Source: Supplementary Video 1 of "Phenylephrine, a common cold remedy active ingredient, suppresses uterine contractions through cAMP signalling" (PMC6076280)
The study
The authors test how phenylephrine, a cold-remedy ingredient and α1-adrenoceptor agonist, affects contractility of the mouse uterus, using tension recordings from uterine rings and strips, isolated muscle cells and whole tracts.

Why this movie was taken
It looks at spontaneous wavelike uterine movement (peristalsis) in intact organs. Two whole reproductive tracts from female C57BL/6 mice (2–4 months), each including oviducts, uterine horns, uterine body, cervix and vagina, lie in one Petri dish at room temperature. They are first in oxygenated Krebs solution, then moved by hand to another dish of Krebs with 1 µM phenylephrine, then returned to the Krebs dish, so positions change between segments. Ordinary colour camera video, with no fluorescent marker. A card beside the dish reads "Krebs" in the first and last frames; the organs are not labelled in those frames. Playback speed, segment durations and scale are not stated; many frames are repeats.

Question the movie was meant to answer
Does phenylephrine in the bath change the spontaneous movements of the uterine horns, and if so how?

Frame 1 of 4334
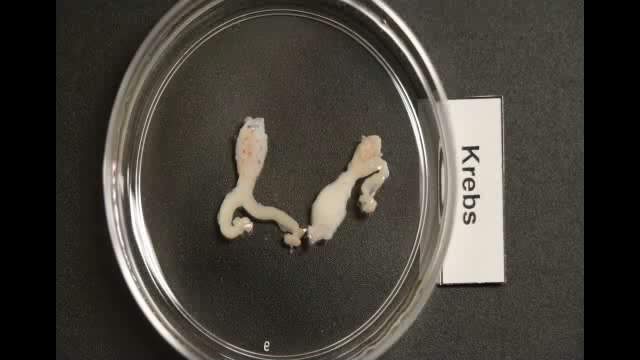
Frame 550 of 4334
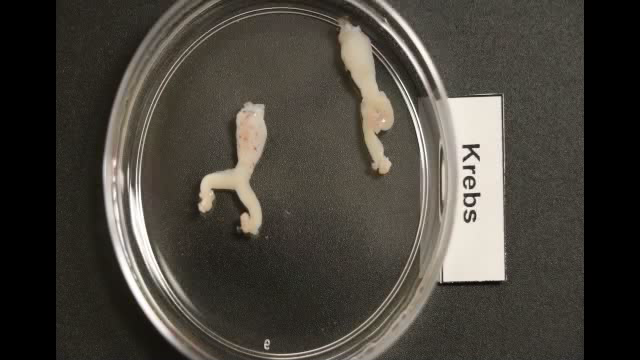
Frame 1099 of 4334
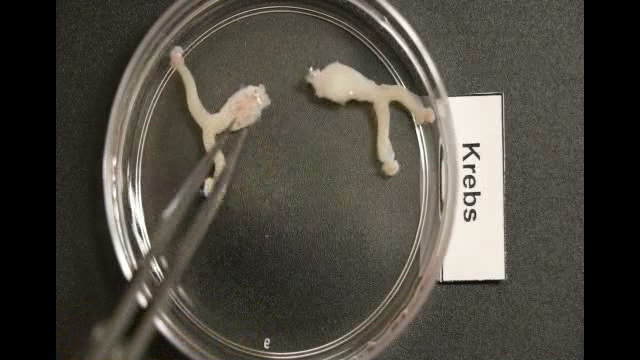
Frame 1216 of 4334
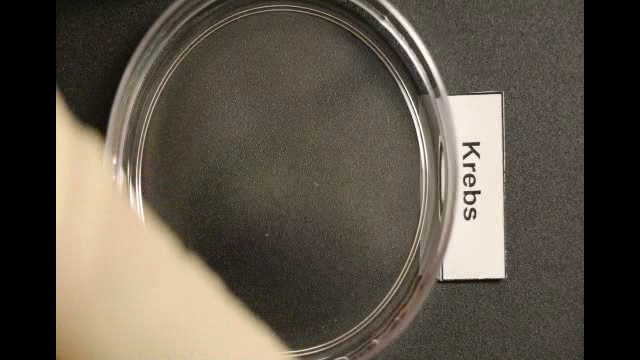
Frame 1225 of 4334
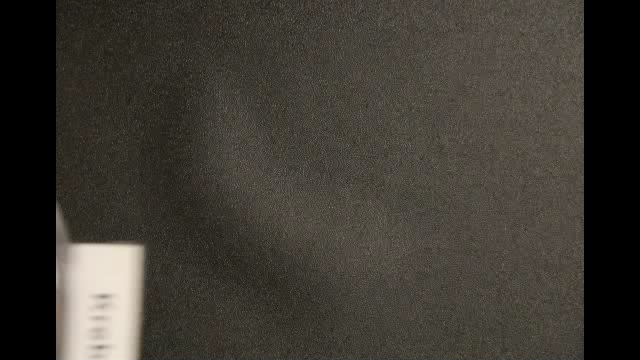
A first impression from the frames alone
An α1-agonist bath coincides with stilling and lengthening of the horns, and movement returns on washout. Seen: horns bend, fold and re-extend in Krebs. In the PE bath they make no bend-and-return swings, and most become longer and more slender. They bend, ball up and re-extend again in Krebs. Established: α1-receptors acting through Gq would be expected to raise calcium and contract smooth muscle, so shortening was the simpler prediction. Inference: an inhibitory pathway dominates, possibly β2-receptors and cAMP. The active-quiet-active order argues against simple tissue decline. With two tracts and no vehicle transfer, this is strong visually but not proof of mechanism.

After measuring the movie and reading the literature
Phenylephrine stills and lengthens mouse uterine horns
In two isolated mouse uteri, all four horns went nearly still and grew longer in phenylephrine, and three of the four made large movements again in plain solution; the source paper made this movie to show the quieting.

The test that would settle cause, moving the organs into a second dish of plain Krebs, was not filmed, and no blocker was used. What follows is association in two tracts, joined to the authors' separate experiments.

A uterus lying free in a dish writhes as its muscle contracts. The first reader saw the horns stop doing this in phenylephrine, grow longer, and move again in Krebs. The first two parts hold in every horn. Outline change over 88 frames falls from 0.55 to 0.05 in the pink-spotted tract (T1) and from 0.59 to about 0.095 in the whiter one (T2). Late-drug length exceeds the 95th percentile of Krebs lengths in 4 of 4 horns. Stillness comes gradually, after an early phase of one-way unfolding. The clip is not frozen: T2's vagina reshapes while its horns barely move. Thinning is modest.

Two measurements weaken the story for T1. It was already slowing in Krebs, from about 0.7 to 0.37, and its extremes just overlap with the drug segment. After washout it stayed sluggish (0.13, then 0.19); its lower horn swings only from about frame 3650, and its upper horn bends once and then holds a hook shape to the end. So large movements return in 3 of 4 horns, and tissue decline may contribute in T1. T2 carries the clean case: no slowing beforehand, no overlap, and vigorous motion straight after the second transfer, which also argues against handling.

Long, limp, still horns fit relaxation better than a sustained cramp. The reader's inference, that a β2-cAMP brake overrides α1 contraction, is not testable here, but the authors tested it: inhibition in rings and strips reverses on wash, a β2 blocker but not prazosin prevents it, and the blocker or β2 siRNA largely abolishes the cAMP rise. Fig. 8g,h uses stills from this movie, and the supplement reports similar behaviour in three further uteri. Others stop whole mouse uteri with the β2 agonist salbutamol.

Left over are descriptive details: measured lengthening, unequal recovery, and a vaginal trunk that is shorter at drug entry in 1 of 2 tracts. The last was in a tract gripped by forceps at that spot, and I would not build on it.

Verdict: stilling and lengthening confirmed in all four horns, return in three; interpretation supported by the paper's other experiments; not new.

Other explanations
1. Handling or transfer makes tissue pause: about 4%. For: each dish change is a transfer, no vehicle control, and T1 stays sluggish after the second one. Against: T2 moves vigorously straight after the second transfer, and PE inhibits mounted rings without transfer.
2. Tissue decline, cooling or low oxygen: about 3% overall, more plausible as a contributor in T1. For: T1's movement halved late in Krebs before PE and one horn never resumed large swings. Against: T2 did not slow and recovered fully; T1's lower horn recovered.
3. Sustained α1 contraction that looks still: about 2%. Against: 4 of 4 horns lengthen and do not thicken; tension falls to baseline in rings and strips.
4. Editing or frozen frames: about 1%. Against: T2's vagina changes shape in late PE. Playback rate is unknown; matching Fig. 8g to frames suggests ~90 file frames per stated 10 s (by eye), and equal rates in all segments are assumed.
5. Longer only because horns lie flat: a likely contributor to size. Against it as the whole: late-PE medians exceed the Krebs 95th percentile in 4 of 4 horns.

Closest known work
Nearest: PMC6076280 (source, opened): same stilling, with the β2/cAMP mechanism and wash reversal tested in rings, strips and cells. Left as new: only measured lengthening in 4 of 4 horns and unequal recovery, both descriptive and expected from relaxation. PMC11180618 (opened, passages): the β2 agonist salbutamol is used to stop whole mouse uteri contracting ex vivo; same organ and receptor class, different drug, pinned horns, no washout in the passages read. PMC4206458 (opened, passages): vaginal strips of non-pregnant mice almost never contract spontaneously (1 of 22); no phenylephrine test found. PMC5639028 (abstract only): β agonists attenuate human myometrial contraction.

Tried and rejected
Whole-frame differences were dominated by hands, camera jumps and compression. First segmentation failed on a library argument. Fixed boxes on T1's horns after washout can miss a horn or include T2, so I used per-tract outlines and viewed frames; outlines fail after ~3650 where tracts touch, so late recovery is by eye. Ellipse-fit vaginal length jumped and was replaced by trunk length. My first comparison used all of Krebs and hid T1's slowing before PE; splitting Krebs into thirds exposed it. Left and right horn labels (A, B) follow the side of the trunk axis and can swap when a tract rolls over. Searches found no closer open paper.

